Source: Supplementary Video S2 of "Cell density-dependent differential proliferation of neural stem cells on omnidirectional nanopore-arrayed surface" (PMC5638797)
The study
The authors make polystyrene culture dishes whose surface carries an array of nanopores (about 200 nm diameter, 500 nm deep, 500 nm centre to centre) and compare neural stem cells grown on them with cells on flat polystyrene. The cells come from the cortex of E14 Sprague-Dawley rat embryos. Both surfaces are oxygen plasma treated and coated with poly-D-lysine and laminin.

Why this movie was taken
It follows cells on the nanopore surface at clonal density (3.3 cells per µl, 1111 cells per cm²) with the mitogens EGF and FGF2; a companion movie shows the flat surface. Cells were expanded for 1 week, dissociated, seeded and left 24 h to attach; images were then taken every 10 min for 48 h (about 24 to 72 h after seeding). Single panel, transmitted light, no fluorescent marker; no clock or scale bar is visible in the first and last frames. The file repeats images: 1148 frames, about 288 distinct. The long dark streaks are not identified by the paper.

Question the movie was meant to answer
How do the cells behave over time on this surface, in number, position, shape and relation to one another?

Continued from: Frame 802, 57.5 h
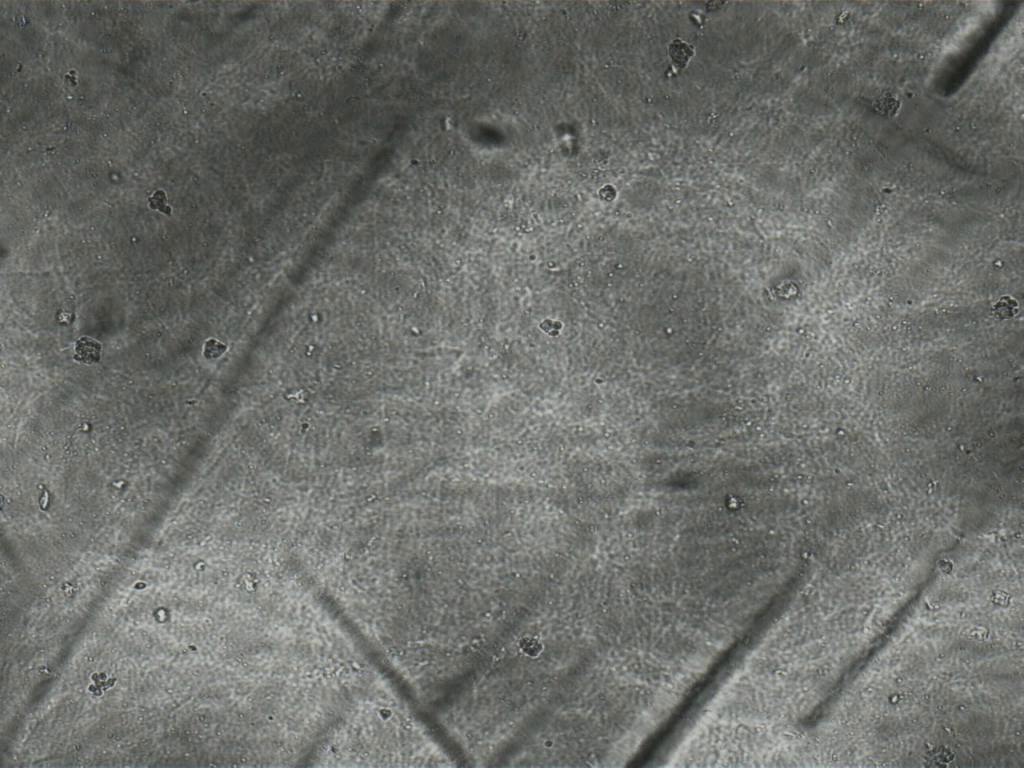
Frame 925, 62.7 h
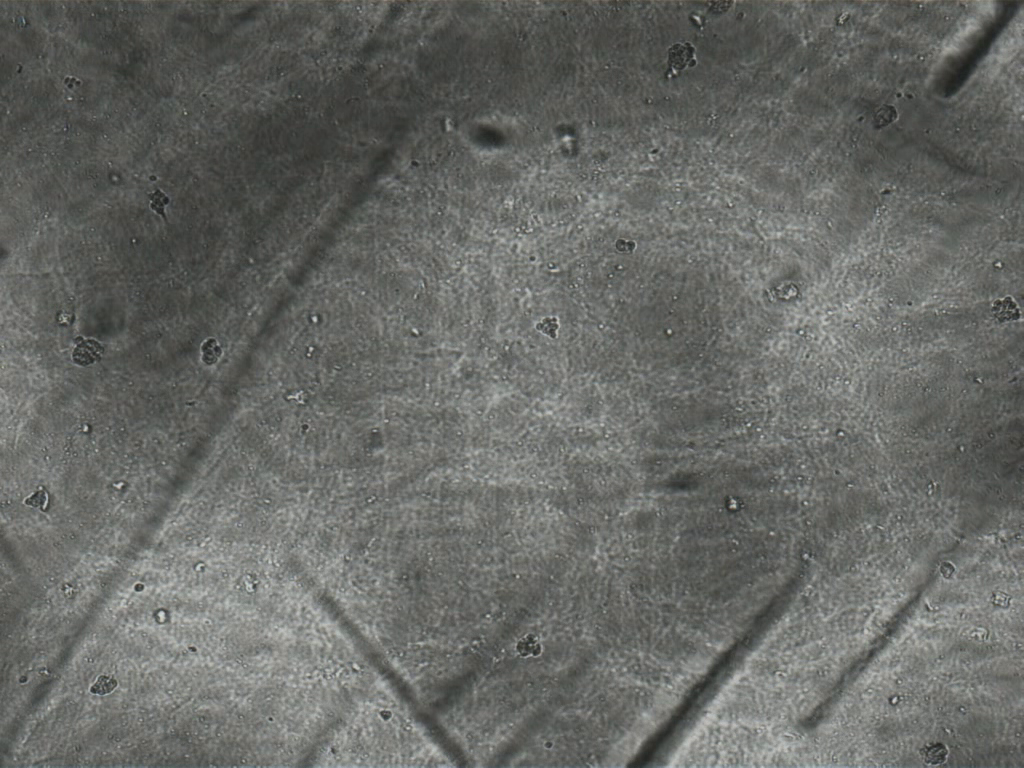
The groups keep crawling and changing shape, with cell–cell contacts holding through both. At the left edge, the group that had withdrawn comes back into view as a compact cluster of several lobes, larger than the two sisters that formed it, which fits further division while it was mostly hidden. It moves about two body lengths in less than an hour, touches the bright lens-shaped body by 62.5 h, and lies against it as a triangular mass at 62.7 h. That body has not changed since 24 h, so this is a group meeting an obstacle on the surface and probably not two cells joining.

The upper-left group opens into two arms. As one arm draws in, a small round body is left beside it from about 58.7 h, probably a shed fragment or dying cell, and it stays separate. The rest stretches into a tailed spindle by 59.3 h, then shortens again. The wandering group runs, turns back, pauses near 60–62 h, then runs again in a new direction, as expected for random search.

The group beside the long streak cycles between round and extended in place. The cell near the right-hand streak becomes angular again without two daughters, weakening mitosis as the reason it rounded.

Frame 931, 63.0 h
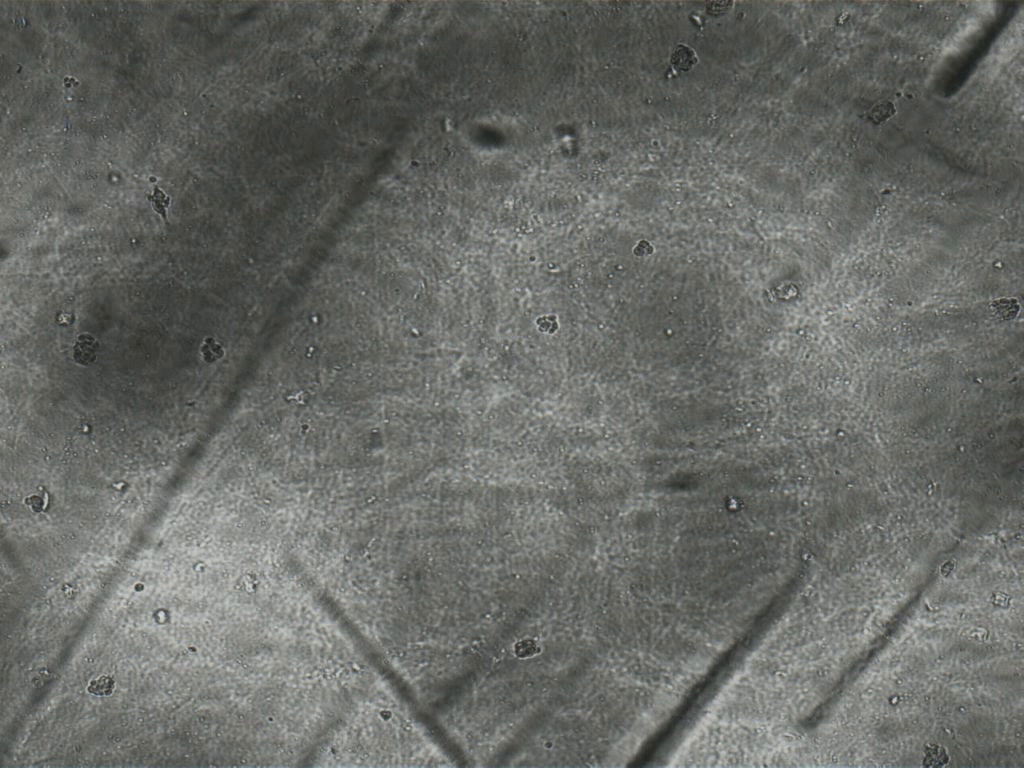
The left-edge group is rounding up beside the bright lens-shaped body. Within about one imaging interval its triangular outline becomes dark, compact and faintly lobed, still touching that body, whose own outline and position do not change. Probably the group pulled in its edges by actomyosin contraction. Since the neighbour looks inert, the contact says little about cadherin adhesion, and the group's cohesion is the informative part.

The wandering group shifts about a body length and goes from two lobes to a compact three-lobed cluster, undoing part of its last step; this back-and-forth fits laminin contacts that release in bursts. The central group draws its corners in and becomes rounded and lobed almost in place, whereas the upper-left group lengthens its tail, its small round neighbour still separate. Cell–cell contacts therefore outlast each reshaping. I see no division.

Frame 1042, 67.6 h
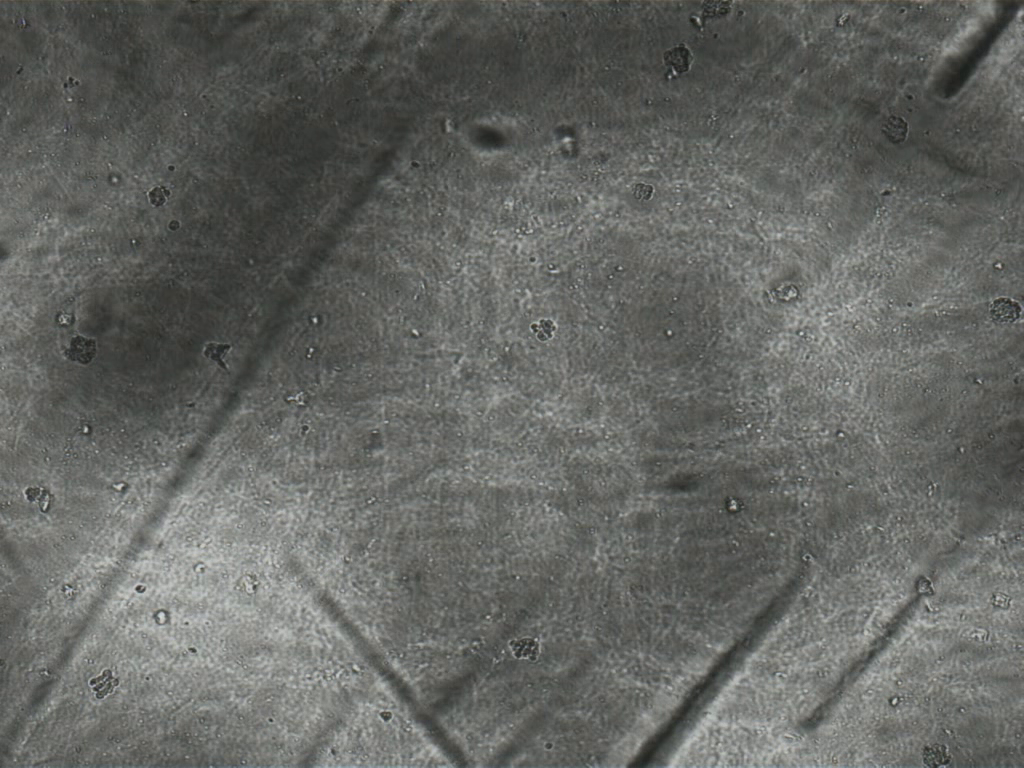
A cell leaves the upper-left group, showing that cohesion is strong but not absolute. The tip of its tail swells into a knob on a narrow neck at 65.0 h and is separate by 65.2 h. It then stays close to that spot as a small rounded body while the rest pulls into a compact ball. Probably the tip kept its grip on laminin while the others contracted. The earlier small round body is still visible on the opposite side of the group, so this is a different one.

At the left edge, the group, now with several lobes, is off the bright lens-shaped body by 63.4 h, back against it by 63.9 h, then shifts around it, first below and later above. The group stays whole while the lens-shaped body does not move, so the group is crawling around and partly over an obstacle.

The wandering group runs a couple of body lengths by 63.7 h, nearly stops until about 66 h, then moves sideways in another direction. It stays whole, now rounded with several faint lobes.

By the long streak, a group rounds up, then sends out a pointed process by 67.6 h. The larger upper-right group becomes a rounder, many-celled colony. This fits compaction with possible growth; no division is resolved.

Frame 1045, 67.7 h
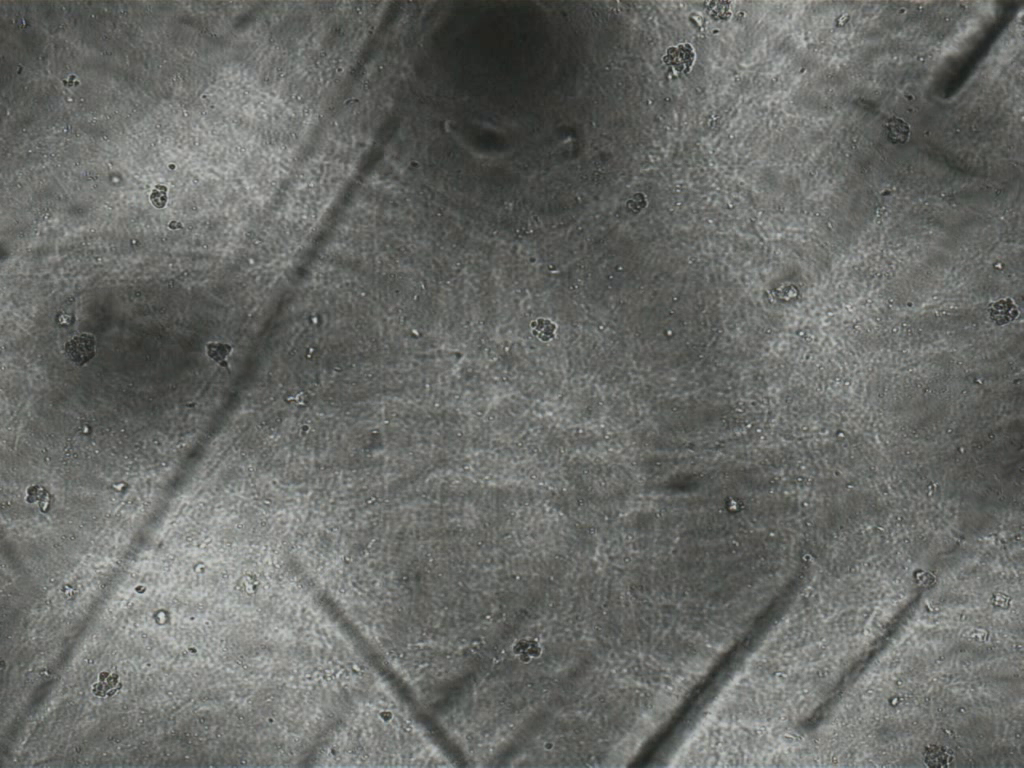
The cells reshape within about one imaging interval while their groups hold together. The round body that came off the upper-left group becomes lower and irregular, with a short extension to one side. It is therefore probably a living cell starting to spread or crawl on laminin, although blebbing in a failing cell could look similar; the illumination also changes here, so I rely on outline and not on darkness. The group next to it narrows and shows distinct round lobes, still without touching it.

The group beside the long streak shortens its pointed process into a stubby, knobbed tip as its body fills out, so the extension was probably a brief probe, pulled back by actomyosin. The wandering group shifts about half a body length, still whole. The central group draws its open lobes closer, whereas the lower central group opens into a rosette almost in place, again suggesting that each group's tension varies independently. The angular cell near the right-hand streak rounds up once more, now with faint lobes and no visible division.

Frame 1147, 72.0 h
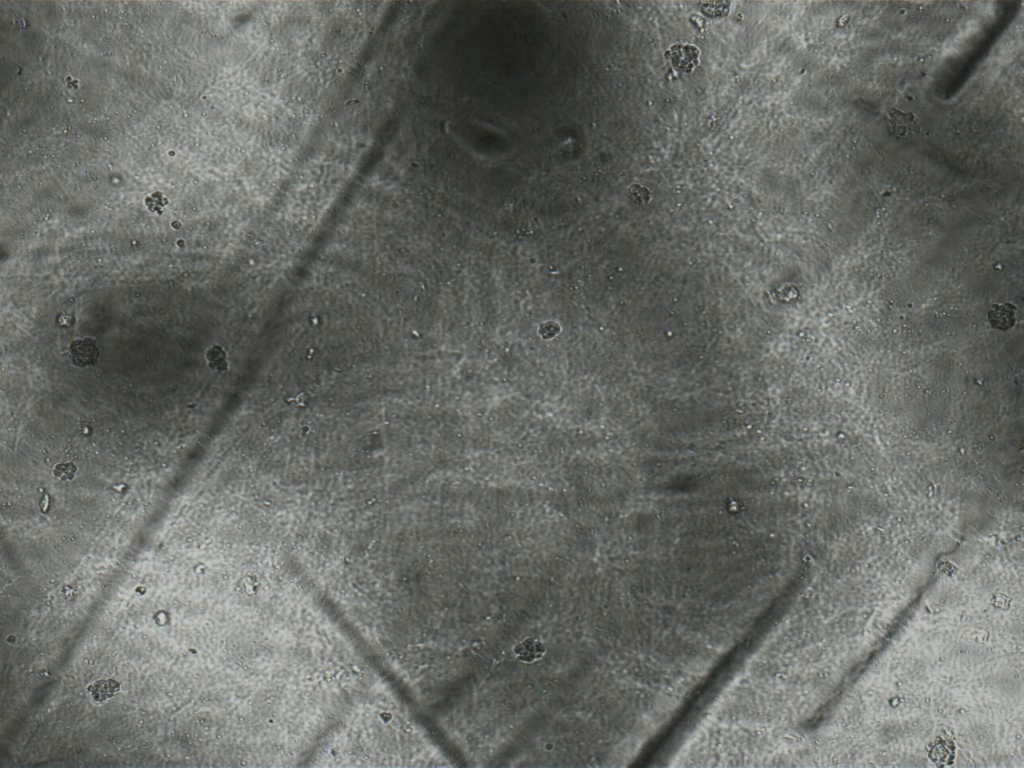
The groups end the 48 h compact, larger and still mobile. The cell shed by the upper-left group probably divides: it elongates at 69.2–69.4 h, constricts at about 69.6 h, and by 69.9 h is two round bodies that stay smooth and apart to 72.0 h. The split is gradual and the halves are similar in size, so division fits better than fragmentation, and no other body arrived.

At the left edge, the lobed group stays against the bright lens-shaped body until about 71.6 h, then crawls off as an intact cluster, leaving that body exactly where it was.

The small lobed group near the right-hand streak crosses to one side by about 68.2 h and returns by 70.2 h, then stalls, so the streak is no barrier. The wandering group moves back and forth with almost no net gain. The central and long-streak groups tighten, while the upper-right colony looks slightly larger, consistent with proliferation.

Overall, founders have become small, cohesive, motile clusters; the bodies that stayed single and unchanged look like debris. In the companion flat-surface movie, several groups are also compact and lobed until about 42 h but have opened into branched chains of elongated cells by 72 h, with single cells scattered between. The compact endpoint here therefore suggests that the nanopores favour cohesion over spreading, with only one field of each to go on.

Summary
Neural progenitors on this surface multiply into compact groups whose cells hold each other longer than they hold any patch of laminin. At 24 h most are single and weakly spread, with a few small groups. Some groups start by encounter: central neighbours meet by 24.7 h, and an incoming pair joins a cell at the upper right at 27.7 h. Others start by division: a left-edge cell rounds up and splits at 27.0–28.0 h, and its daughters part, then reunite by 34 h. An isolated upper-left cell becomes multi-lobed by 33.9 h with no neighbour joining. From about 27 to 47 h whole groups travel in bursts, pause and turn, as expected if laminin contacts release and re-form while cell–cell contacts, probably cadherin-based, persist. Later most groups stay near one place, apart from one that wanders to the end, and alternate between compact and lobed shapes, probably through actomyosin tension. Cohesion is not absolute: the upper-left group sheds a cell at 65.0–65.2 h, and that cell probably divides by 69.9 h. By 72 h the founders still in view are mostly multicellular clusters.

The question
The movie answers most of it. Number: clusters grow; the outlines of the upper-left, central, lower-left and lower-central groups enlarge about 2.5- to 4-fold, and one division, probably two, can be seen. Exact births cannot be counted, because lobe number varies within minutes and cells enter and leave the field. Position: cells and small groups crawl and wander, but descendants mostly gather and do not disperse (24.0, 42.0 h). Shape: compact single cells become lobed, reversibly compacting clusters with only occasional processes (53.5, 63.0, 72.0 h). Relation: groups stay together, merge early and rarely shed cells. Some clusters are therefore not true clones, a caution also raised for neurospheres in other work (PMC3367915). In the flat-surface movie several groups are compact until about 42 h but are branched chains of elongated cells by 72 h. The nanopores thus appear to favour cohesion, from one field of each.

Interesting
The two surfaces seem to part late. Both carry compact lobed groups at about 42 h, but only the flat-surface groups open out by 72 h. Nanopores may weaken integrin grip or strengthen cell–cell adhesion. I am confident of the contrast in these two fields, not of its cause. Staining for N-cadherin and focal adhesions over 40–72 h, and blocking each on both surfaces, would test it.

Groups compact and loosen within about one imaging interval, and neighbours do so out of phase. This suggests tension controlled within each group; I am fairly sure of the shape changes, less of the mechanism. Blebbing or rolling could mimic it. Faster imaging with membrane and myosin reporters, plus blebbistatin, would test it.

Daughters do not always stay attached. Left-edge sisters part and then rejoin; the shed cell's presumed daughters stay apart for the last two hours. Staying together may depend on being inside a group. With two examples my confidence is low; tracking labelled nuclei through many divisions would test it. The bright bodies that never move or change, including the left-edge lens-shaped one, are probably debris; a viability dye would settle that.

